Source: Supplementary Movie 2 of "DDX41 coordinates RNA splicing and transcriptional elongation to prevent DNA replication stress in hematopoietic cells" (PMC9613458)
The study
The authors ask what DDX41, a mainly nuclear DEAD-box RNA helicase mutated in some myeloid malignancies, does in cells. They lower its level with small interfering or short hairpin RNAs, or block it with inhibitors, in several human cell lines, and examine RNA processing, DNA replication and the cell cycle.

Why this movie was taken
It is one of three time-lapse movies made to follow cell cycle progression and mitosis in living cells. The cells are human U2OS cells stably expressing GFP-tagged histone H2B (green), which marks chromatin, so nuclei and chromosomes are seen. Here they were transfected with siDDX41#1, one of two siRNAs against DDX41; the companion movies show siControl (movie 1) and siDDX41#2 (movie 3). Single wide field of GFP fluorescence, no panels, printed clock or scale bar. The supplement implies 10 min between original frames (20 frames = 200 min); the file appears to show most frames twice. The delay between transfection and the first frame is not given in the text available.

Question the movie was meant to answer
How do cells given this DDX41 siRNA go through mitosis, how long does it take, and what do their nuclei look like before and after?

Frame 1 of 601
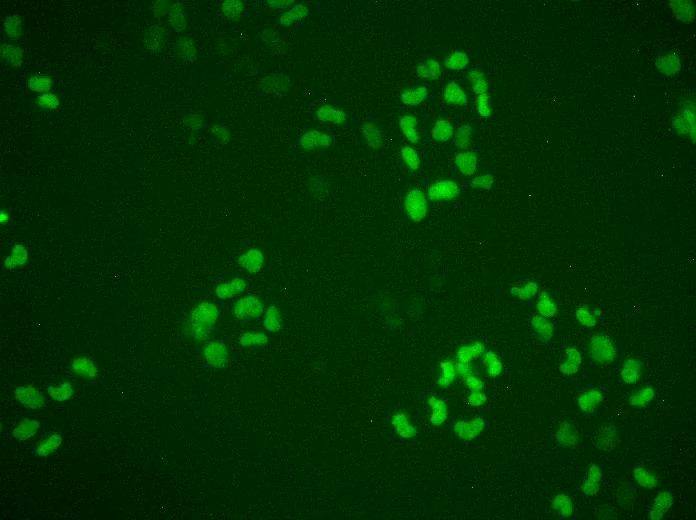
These U2OS osteosarcoma cells carry GFP on histone H2B, a nucleosome core protein, so the signal reports where chromatin is and how tightly it is packed. In a normal cycle, chromatin stays dispersed while DNA is replicated, then condenses, aligns on the spindle and separates into two daughter nuclei; in the siControl movie, condensation to separation takes about 40 to 60 min, only four to six 10 min intervals. DDX41 is an RNA helicase linked to splicing and to control of RNA-DNA hybrids; its knockdown causes replication stress and DNA breaks in U2OS cells (PMC8677849). Such damage could delay mitotic entry or make chromosomes segregate badly, which this movie can test.

At the start nearly every cell is in interphase, with smooth, diffuse chromatin and no clear metaphase plate or anaphase pair, whereas the siControl field already holds plates. The cells sit in loose colonies, probably clones of earlier divisions. Many nuclei are kidney-shaped or lobed, and one has a small chromatin body beside it, a likely micronucleus left by an earlier segregation error. About a third of the outlined nuclei are clearly indented, against about one in 25 in siControl and about a fifth with siDDX41#2, so much of the lobing probably comes with the knockdown and not with U2OS alone, although each is one field. A small, very bright body at the field's edge could be a condensed mitotic or a dying cell. Dimmer nuclei may express less H2B-GFP or lie out of focus.

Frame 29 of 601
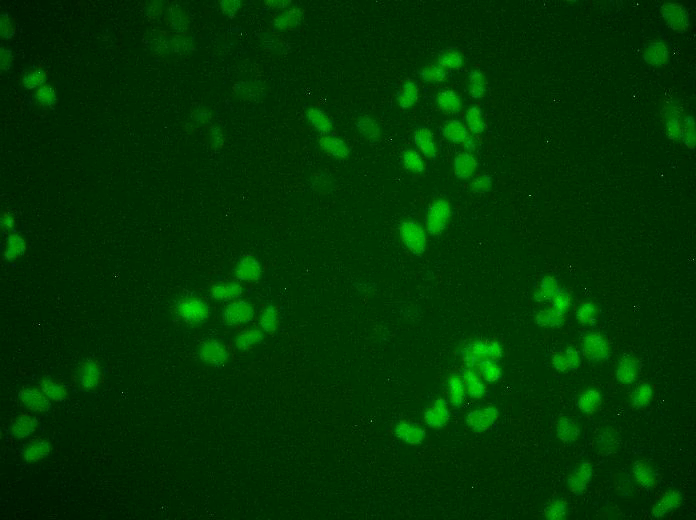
The cells spend this interval mostly in interphase, moving and reshaping their nuclei. About 140 min pass, longer than a usual U2OS mitosis, yet no anaphase pair appears. One dim nucleus in the upper colony condenses into a small, narrow mass within about 20 min, probably a mitotic entry, then is lost between its neighbours. In the siControl movie at least three anaphases occur in the same time among fewer than half as many nuclei, so division is already rare here, and transfection alone does not explain it.

Several lobed nuclei become smoother ovals, including the pair beside the upper colony. Part of the lobing was therefore reversible, probably set by cytoskeletal forces on the nucleus, although focus may add to the smoothing. The two large nuclei below that colony rotate and drift away together, while cells in the lower clusters crowd until their nuclei overlap.

One nucleus in the left colony looks brighter and hazy; it could be a rounding cell or two overlapping nuclei, as no chromosomes resolve. The bright body at the edge dims and becomes irregular without a visible division, leaving its fate unresolved.

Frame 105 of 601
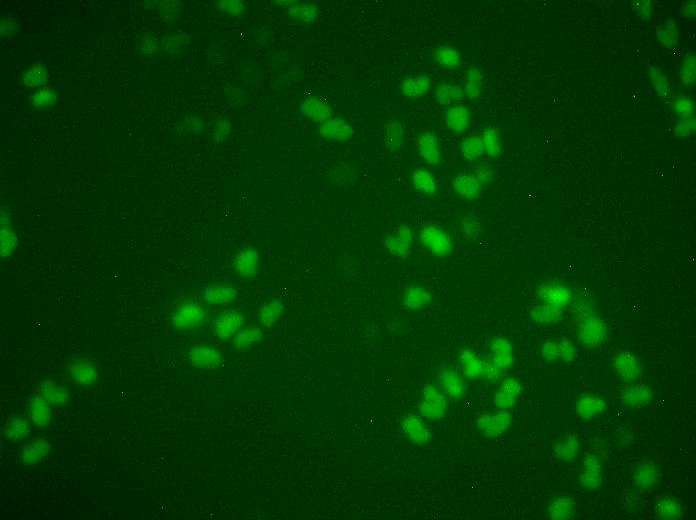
Cells are now completing mitosis, so this siRNA has not blocked entry or chromosome separation. Below the upper colony, one of the two large, smooth nuclei, probably in G2, becomes clumpy, gathers into a compact mass and separates into two sets, all within about 80 min. That is no long arrest, but it is somewhat slower than the 40 to 60 min seen in the siControl movie. The daughters move apart and decondense, yet within about 30 min one is notched into a V and the other irregular. Uneven nuclear reassembly after imperfect segregation could cause this, although early G1 nuclei are often irregular and no lagging chromatin resolves. Its large neighbour has not divided.

A dim nucleus in the lower right group becomes two, and a nucleus near the upper right edge rounds and splits into two small, bright bodies, a further division. The micronucleated cell fares differently: its chromatin contracts within about 10 min into a narrow bar, stays condensed for about 3 h, then blurs out of focus with no daughters resolved. This fits stalled mitosis or death. Most cells stay in interphase over these roughly 6 h. The left colony's hazy nucleus never resolves chromosomes, making overlap or rounding without mitosis likelier.

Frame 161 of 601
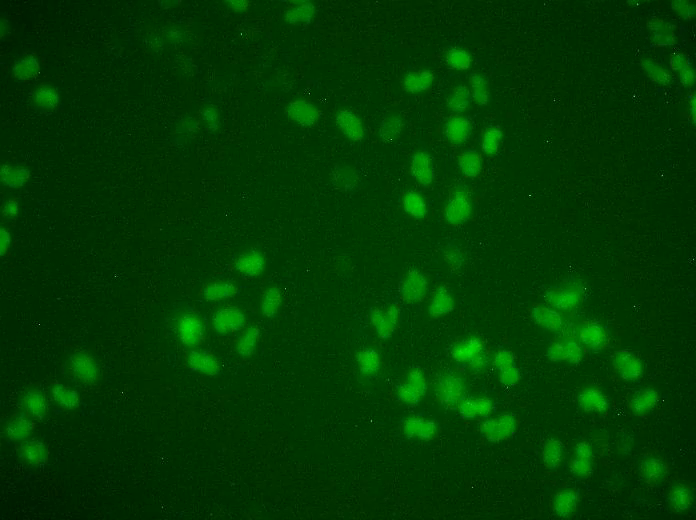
The second large cell below the upper colony now completes mitosis, at much the same pace as the first. Its smooth nucleus condenses into a bright, narrow chromatin mass resembling a metaphase plate seen edge-on, then separates into two compact sets, about 90 min in all. This cell shows no prolonged arrest, though siControl cells usually need only 40 to 60 min. By roughly 45 min later the daughters have decondensed into similar-sized nuclei, one oval, the other becoming triangular, with no chromatin bridge resolved.

The first pair's daughters remain lobed, one deeply V-shaped, nearly 5 h after the last note. Such persistence makes a brief early-G1 shape less likely; distorted envelope reassembly or cytoskeletal force could maintain it. Several two-lobed nuclei in the lower clusters also stay joined or closely paired as they move, so they may be dumbbell-shaped or binucleate.

A right-hand nucleus brightens and narrows, then stays rounded and bright for the rest of the interval, over 3 h, without resolving a second daughter. It may be held in mitosis, although its chromosomes are not clear enough to prove it.

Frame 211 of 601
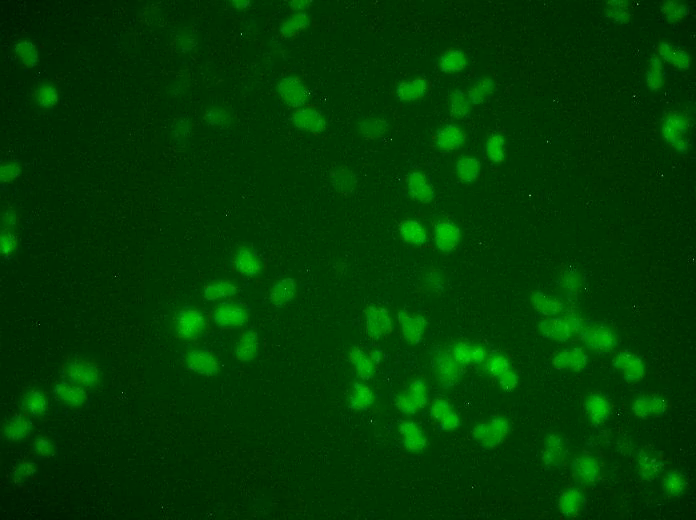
Mitosis still ends in two nuclei here, but only after a long hold. In the lower left colony, a nucleus rounds into a condensed, hazy mass with a bright core, shifts through irregular and bar-like outlines, and separates only about 190 min later, against 40 to 60 min in the siControl movie. One daughter re-forms as a compact oval and the other as a bent crescent. A delay in chromosome alignment would explain the hold, though the plate itself does not resolve. In the lower right group, a two-lobed nucleus becomes clumpy and rounds within about 30 min, then stays rounded and hazy, so a misshapen nucleus probably can enter mitosis. Nearby, a hazy nucleus contracts to a bright spot and loosens into a ragged cluster of grains, most likely mitotic chromosomes, although fragmentation in a dying cell is possible.

The second pair of daughters below the upper colony, earlier fairly smooth, become notched and lobed over these 4 h. Lobing therefore deepens during interphase, so faulty envelope reassembly at mitotic exit need not be the whole cause; cytoskeletal pulling or a weak lamina could contribute. The first pair's V-shaped nucleus becomes three-lobed, with one small lobe nearly pinched off, perhaps a nuclear bud. Dumbbell-shaped nuclei persist nearby.

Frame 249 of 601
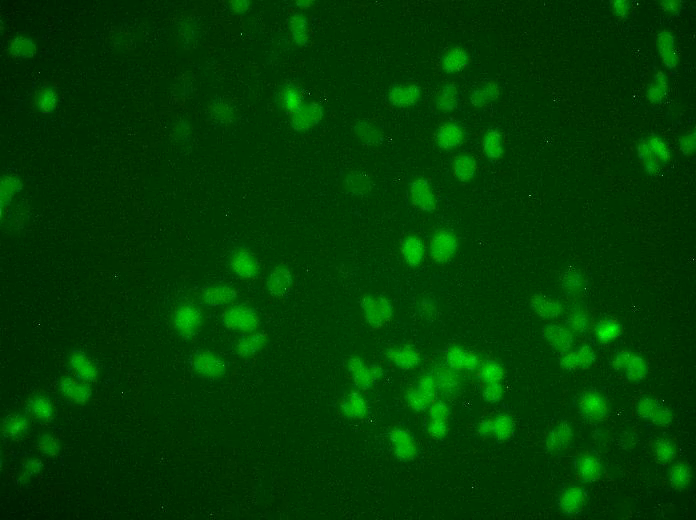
A cell that has been rounded for hours now condenses tightly without dividing. In the lower right group, the nucleus that narrowed at the time of the second large division has stayed bright and rounded for over 9 h, turning between round and elongated outlines. It then contracts within about 10 min into two bright, touching lobes, which merge into one dense body over the next hour. Collapse after a failed mitosis or pyknosis in a dying cell fits better than anaphase, since the lobes never move apart. In the upper left pair, one large smooth nucleus condenses within about 20 min into a narrow bright mass, probably chromosomes aligning at metaphase. In the lower left colony, a nucleus also becomes clumpy, then rounded and hazy, probably another mitotic entry.

The grainy nucleus of the last note gives way within about 30 min to one hazy, rounded nucleus. That weakens the death reading but, with no sister resolved, leaves segregation unproven. The two-lobed nucleus beside it that rounded up earlier remains rounded.

Several lobed nuclei in the lower cluster keep or deepen their constrictions while staying paired, so their shape is stable through interphase. By contrast, the two central nuclei remain smooth, and one enlarges, perhaps while preparing to divide.

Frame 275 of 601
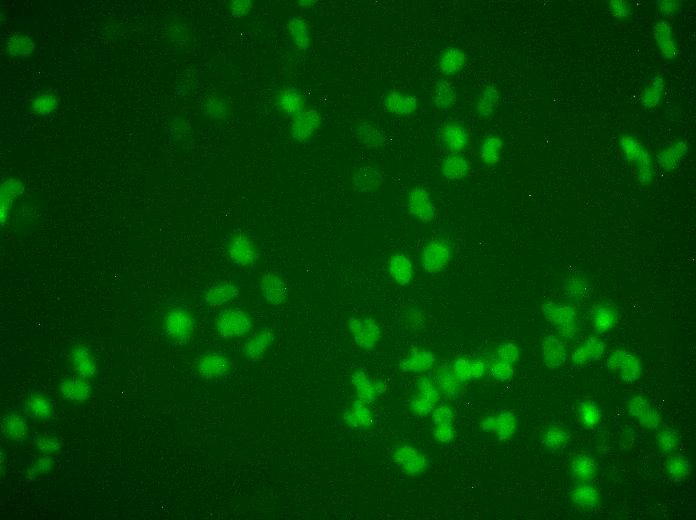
Cells still enter mitosis, but several stay condensed or rounded without resolving two chromosome sets. In the upper left pair, the narrow chromatin mass stays condensed and turns for about 90 min, then becomes hazy while its cell remains rounded. Haze in a rounded cell can simply mean that chromosomes lie above the focal plane, so this is not clear exit from mitosis; delay with unaligned chromosomes is at least as likely. The dense body in the lower right group, where two lobes had merged, stays compact throughout, favouring collapse or death over decondensing daughters.

Below it, a rounded, hazy nucleus contracts within about 10 min into a small, bright mass and remains so for about 90 min with no resolved anaphase. This could be a metaphase delay, unlike the divisions earlier, or a dying cell. A flat, triangular nucleus nearby abruptly rounds and brightens at the end, probably entering mitosis. The two-lobed nucleus that rounded earlier is still a hazy ball after more than 7 h.

Lobed and dumbbell nuclei keep their constrictions as they move, while the two smooth central nuclei remain in interphase.

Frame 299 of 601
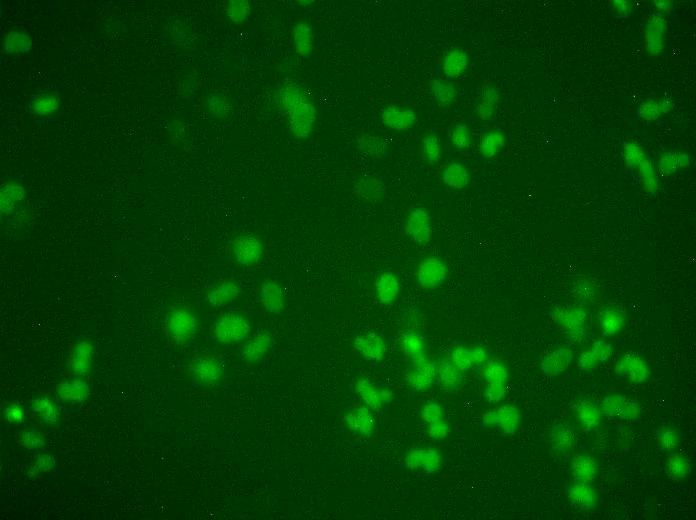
One cell segregates cleanly while others stay rounded or condensed. In the upper central colony, a nucleus rounds, condenses into a narrow plate and splits into two compact chromatin sets about 60 to 70 min after condensation begins; over the next hour its daughters separate and begin decondensing, with no bridge resolved. In the lower right group, the small, bright mass that looked delayed softens and broadens into one hazy body over about 3 h from its condensation. This weakens the dying-cell reading and allows exit without segregation, though an out-of-focus sister could be missed. The upper left nucleus alternates between bright bars and haze as its rounded cell turns, so it is probably still in mitosis after more than 4 h.

A lobed nucleus in the lower cluster condenses within about 20 min, so misshapen nuclei probably still enter mitosis. It remains one bright body for over an hour, as does a small nucleus in the lower left colony; both could be metaphase cells or pyknotic. Beside the latter, a long-rounded nucleus swells into haze and then into ragged bright blobs. The lowest nucleus of the left-central colony also rounds up. Other lobed nuclei keep their constrictions.

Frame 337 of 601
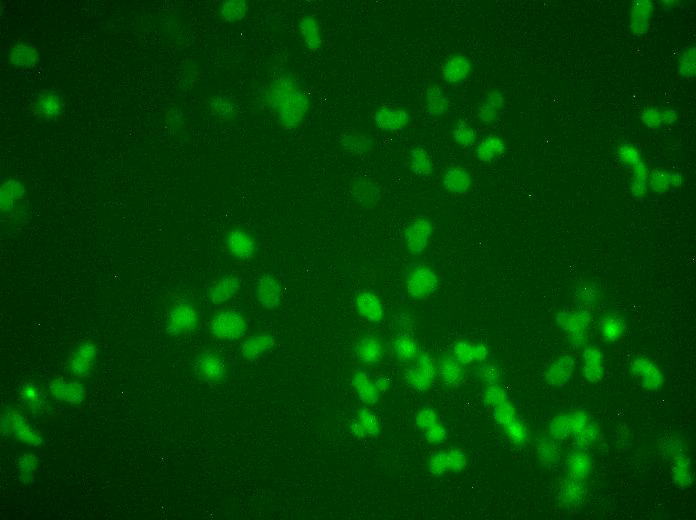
Condensation now outpaces visible segregation: over about 3 h, several nuclei condense and no clear anaphase pair appears. In the lower cluster, a ragged, lobed nucleus compacts within about an hour, then becomes a rounded, hazy ball. Its neighbour, already condensed in the last note, stays bright for roughly 2 h more before dimming, but it too remains round. Neither flattens into an interphase nucleus, so prolonged mitosis is as likely as exit without segregation.

Another nucleus, two-lobed with a bud, becomes a bright wedge within about 10 min and stays so for over 2 h; so abrupt a collapse, with no clumpy stage or rounding first, suits a stressed or dying cell more than metaphase. In the lower left colony, the ragged chromatin scatters into bright grains and specks, then shrinks to a tiny bright spot within a halo. This suggests death more than metaphase.

Interphase lobing also deepens. Two dumbbell nuclei near the right edge narrow to thin waists, and a lower-cluster nucleus nearly pinches off a small lobe, a possible micronucleus precursor. The two smooth central nuclei have not entered mitosis.

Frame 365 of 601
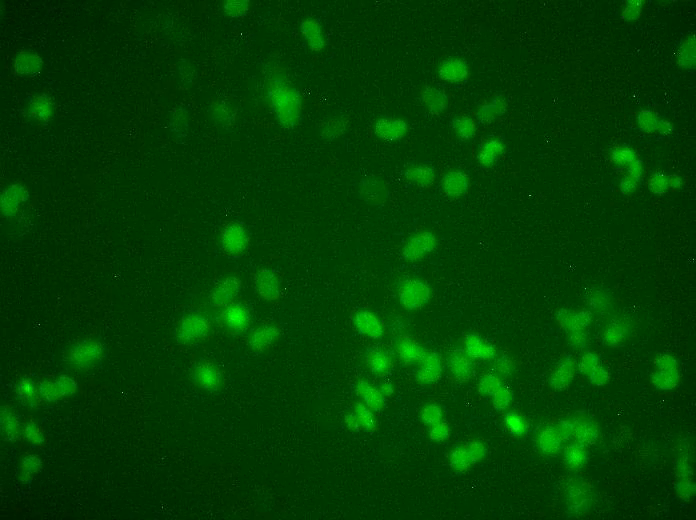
Cells continue to condense without visible segregation: no clear anaphase pair appears in about 140 min. In the left-central colony, a large, smooth nucleus becomes clumpy, as in prophase, and contracts to a bright, compact mass within about 40 min, then stays so for over an hour, consistent with mitotic entry and delayed alignment. Its hazy neighbour instead flattens into one well-defined, slightly lobed nucleus, probably by re-spreading after rounding; whether it passed through mitosis is unresolved.

In the lower cluster, the bright wedge contracts into a short, dense bar and detaches from its neighbours. It has now stayed bright for over 4 h, which fits metaphase arrest or pyknosis. The lower left speck also persists within its halo, strengthening the case for death there. In the lower right group, the dense body formed from two merged lobes dims after about 10 h without a visible sister, perhaps as its cell breaks down or lifts out of focus.

Interphase lobing remains dynamic: one right-hand nucleus becomes deeply indented, while a two-lobed nucleus that has left the upper central colony smooths toward an oval. Cytoskeletal forces therefore probably contribute, alongside any mitotic defects.

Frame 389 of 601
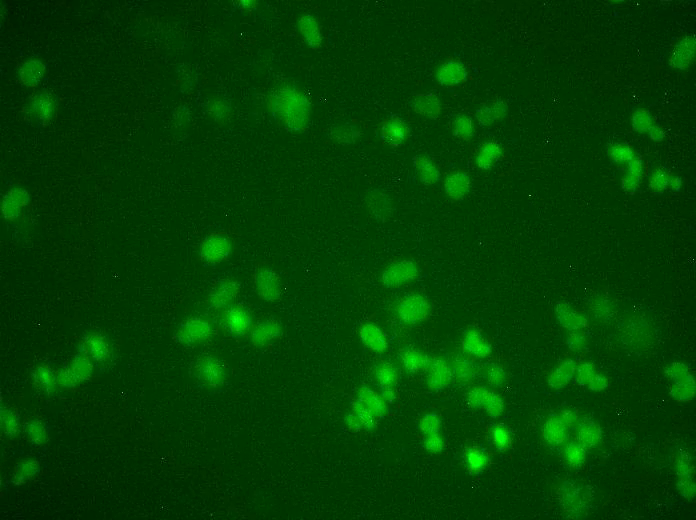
Lobed nuclei can still condense, but again no clear anaphase pair follows over about 2 h. At the bottom of the lower cluster, a two-lobed nucleus becomes a bright, roughly triangular mass within about 20 min, and in the upper central colony a kidney-shaped nucleus compacts equally fast. Mitotic entry could do this, so lobing need not bar it; but collapse this abrupt also fits early pyknosis, and the triangular outline could mean poorly aligned or multipolar chromosomes. Both changes are too recent to show an outcome.

The neighbouring dense bar has stayed bright for over 6 h without separating, far beyond normal mitosis, so arrest or death remains likely. In the lower left colony, an oval nucleus condenses within about 20 min, then blurs into a halo without a visible sister, while the older speck there persists inside its own halo. The dense lower right body, condensed for about 10 h, spreads into a broad, dim blur, as a lysing cell or one leaving the focal plane would.

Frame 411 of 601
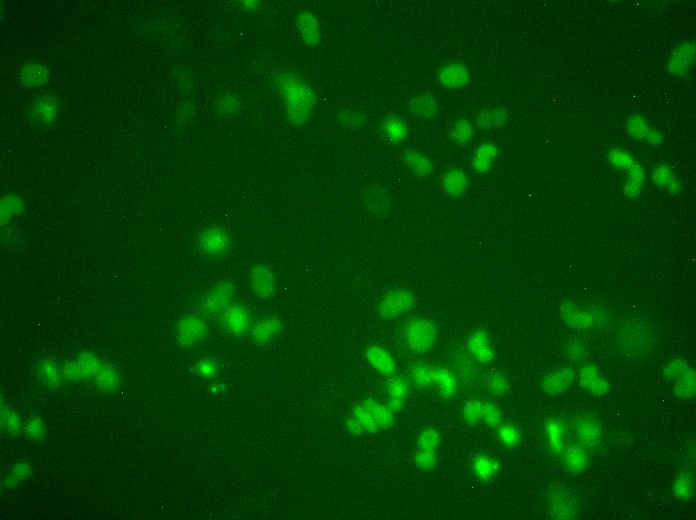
Chromatin fragmentation now joins the outcomes. At the bottom of the left-central colony, a nucleus that has been rounded and hazy for over 9 h compacts into a small, bright body and, within about 10 min, breaks into one larger piece and several separate specks. The pieces are unequal and none decondenses, which fits apoptotic fragmentation better than anaphase. After so long a rounded state the cell probably failed in mitosis, and scattering of chromosomes from a failing spindle is the main alternative.

The triangular mass in the lower cluster stays condensed for over 2 h and extrudes a small bright fragment, either an unaligned chromosome or early fragmentation. The neighbouring dense bar, condensed for about 8 h, rounds up without separating, which keeps arrest or death likely.

Entry nevertheless continues. In the lower right group, a hazy nucleus narrows into a bright bar within about an hour, resembling a metaphase plate seen edge-on. The uppermost nucleus of the left-central colony rounds and brightens, perhaps entering mitosis. No clear anaphase pair appears, while the dumbbell nuclei mostly persist.

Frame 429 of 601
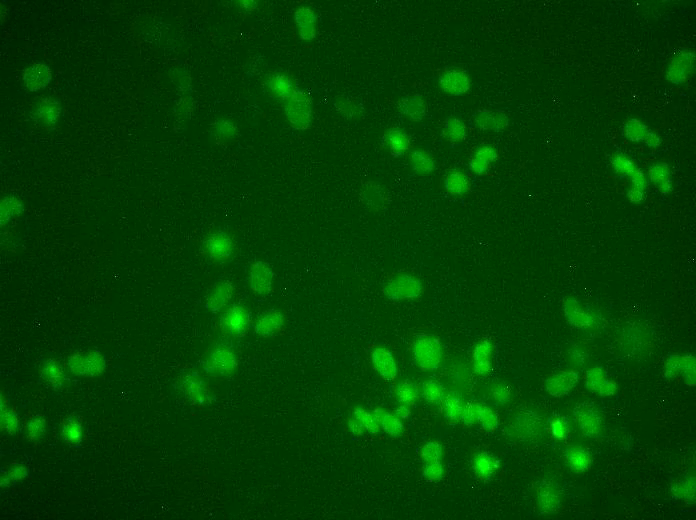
One of the long condensations now ends without chromosome separation. The dense bar in the lower cluster, condensed for about 9 h, gives way within about 45 min to a broad, dim chromatin haze. Mitotic slippage could decondense its chromosomes this way, but a dying cell lysing or lifting out of focus fits at least as well. The triangular mass beside it stays condensed with its small protruding fragment.

The fragmented cell below the left-central colony forms no daughter nuclei; its larger piece loosens into a patchy haze with specks around it. Death remains likely, but chromatin that loosens could also be scattered chromosomes decondensing without division.

Other cells still condense. In the lower left colony, one nucleus appears to compact within about 10 min and move clear of its paired neighbours, then stays bright for over an hour, as expected of a rounding mitotic cell or early pyknosis. The plate-like bar in the lower right group shortens into a compact block but reaches no anaphase in about 90 min, suggesting delay. The left-central colony's uppermost nucleus stays rounded and hazy, so its mitotic entry remains unproven.

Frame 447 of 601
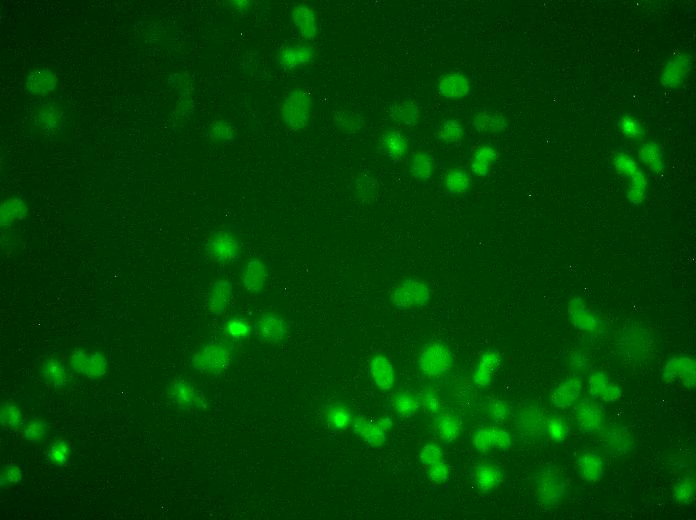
Two cells held rounded for most of a day now return to interphase without visible segregation. In the upper left pair, the cell that condensed about 16 h earlier spreads into a curved band and then a two-lobed nucleus. In the lower right, the once two-lobed nucleus that rounded about 21 h ago begins to flatten into a single large oval. Both fit mitotic slippage, exit as cyclin B runs down without anaphase (PMC3006339), although touching daughters could look alike in the first and a blurred nucleus beside the second could be a sister.

Other lobed nuclei keep condensing. At the left of the lower cluster, one lobe of a joined group brightens within roughly 20 min and moves clear as a compact body, so it was probably a separate cell. Near the right edge, a dumbbell nucleus with a thin waist contracts within about 20 min into one bright body that lasts over 45 min; slow alignment or early pyknosis both fit. The left-central nucleus, already condensed for about 8 h, tightens further into a dense bar. The triangular mass stays condensed after more than 5 h, its fragment no longer resolved. Below the left-central colony, the scattered pieces gather into one hazy, tailed mass, which weakens a simple apoptotic reading there.

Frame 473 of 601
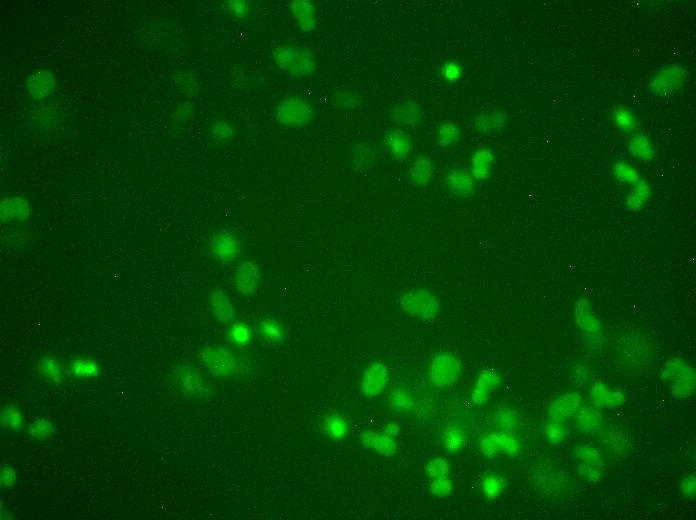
Condensation continues, but no anaphase pair is resolved over about 130 min. In the upper central colony, a smooth oval nucleus collapses within about 10 min into a small, dense body that stays compact for roughly 100 min. In the lower left, a two-lobed nucleus becomes a bright bar within about 20 min and holds for 45. Neither shows the clumpy stage and rounding that preceded the divisions seen earlier, so pyknosis straight from interphase is at least as likely as delayed alignment. The long-condensed left-central bar rounds up without separating, while its neighbour rounds and also condenses.

The flattened lower right nucleus develops deep clefts between several lobes. Following some 21 h of rounding, this fits nuclear envelopes re-forming around unsegregated chromosomes; in RPE-1 cells, mitotic slippage likewise leaves soft, easily deformed nuclei (PMC13672370). The upper left cell, just out of its own long rounded state, resolves from two lobes into several, which also favours multinucleation after slippage.

The lower left colony's bright body travels out of the field, probably in a weakly attached rounded cell, leaving its fate unknown.

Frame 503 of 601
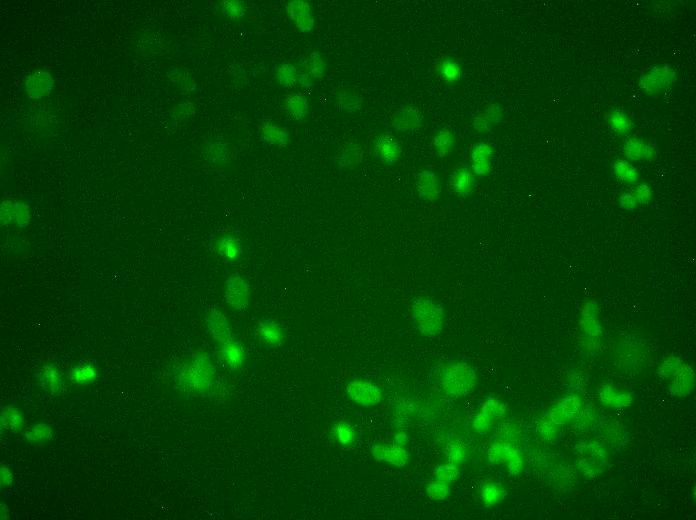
One cell segregates its chromosomes cleanly, ending a long run without a clear anaphase. In the upper left pair, the smooth partner of the multilobed nucleus condenses into a narrow plate, then separates into two compact sets, all within about 75 min. Roughly 25 min later both daughters are decondensing with no bridge resolved. Near-normal mitosis therefore persists late, and defects vary between cells.

Its neighbour now resolves into at least three rounded bodies, favouring multinucleation after faulty segregation over simple flattening, though overlapping nuclei remain possible. The clefted lower-right nucleus similarly keeps several lobes around a paler centre.

The left-central colony's uppermost nucleus, rounded and hazy for over 6 h, breaks within about 10 min into bright, unequal pieces that soon cluster again. This looks apoptotic, although multipolar segregation is possible. In the upper central colony another nucleus rounds and stays condensed for over 2 h.

The dense upper central body and the lower left bar remain condensed for about 4 h and 3 h, strengthening arrest or pyknosis. Near the right edge, a curved chromatin shape parts without condensing into two pieces, each two-lobed. These were probably two touching nuclei, either in neighbouring cells or in one binucleate cell.

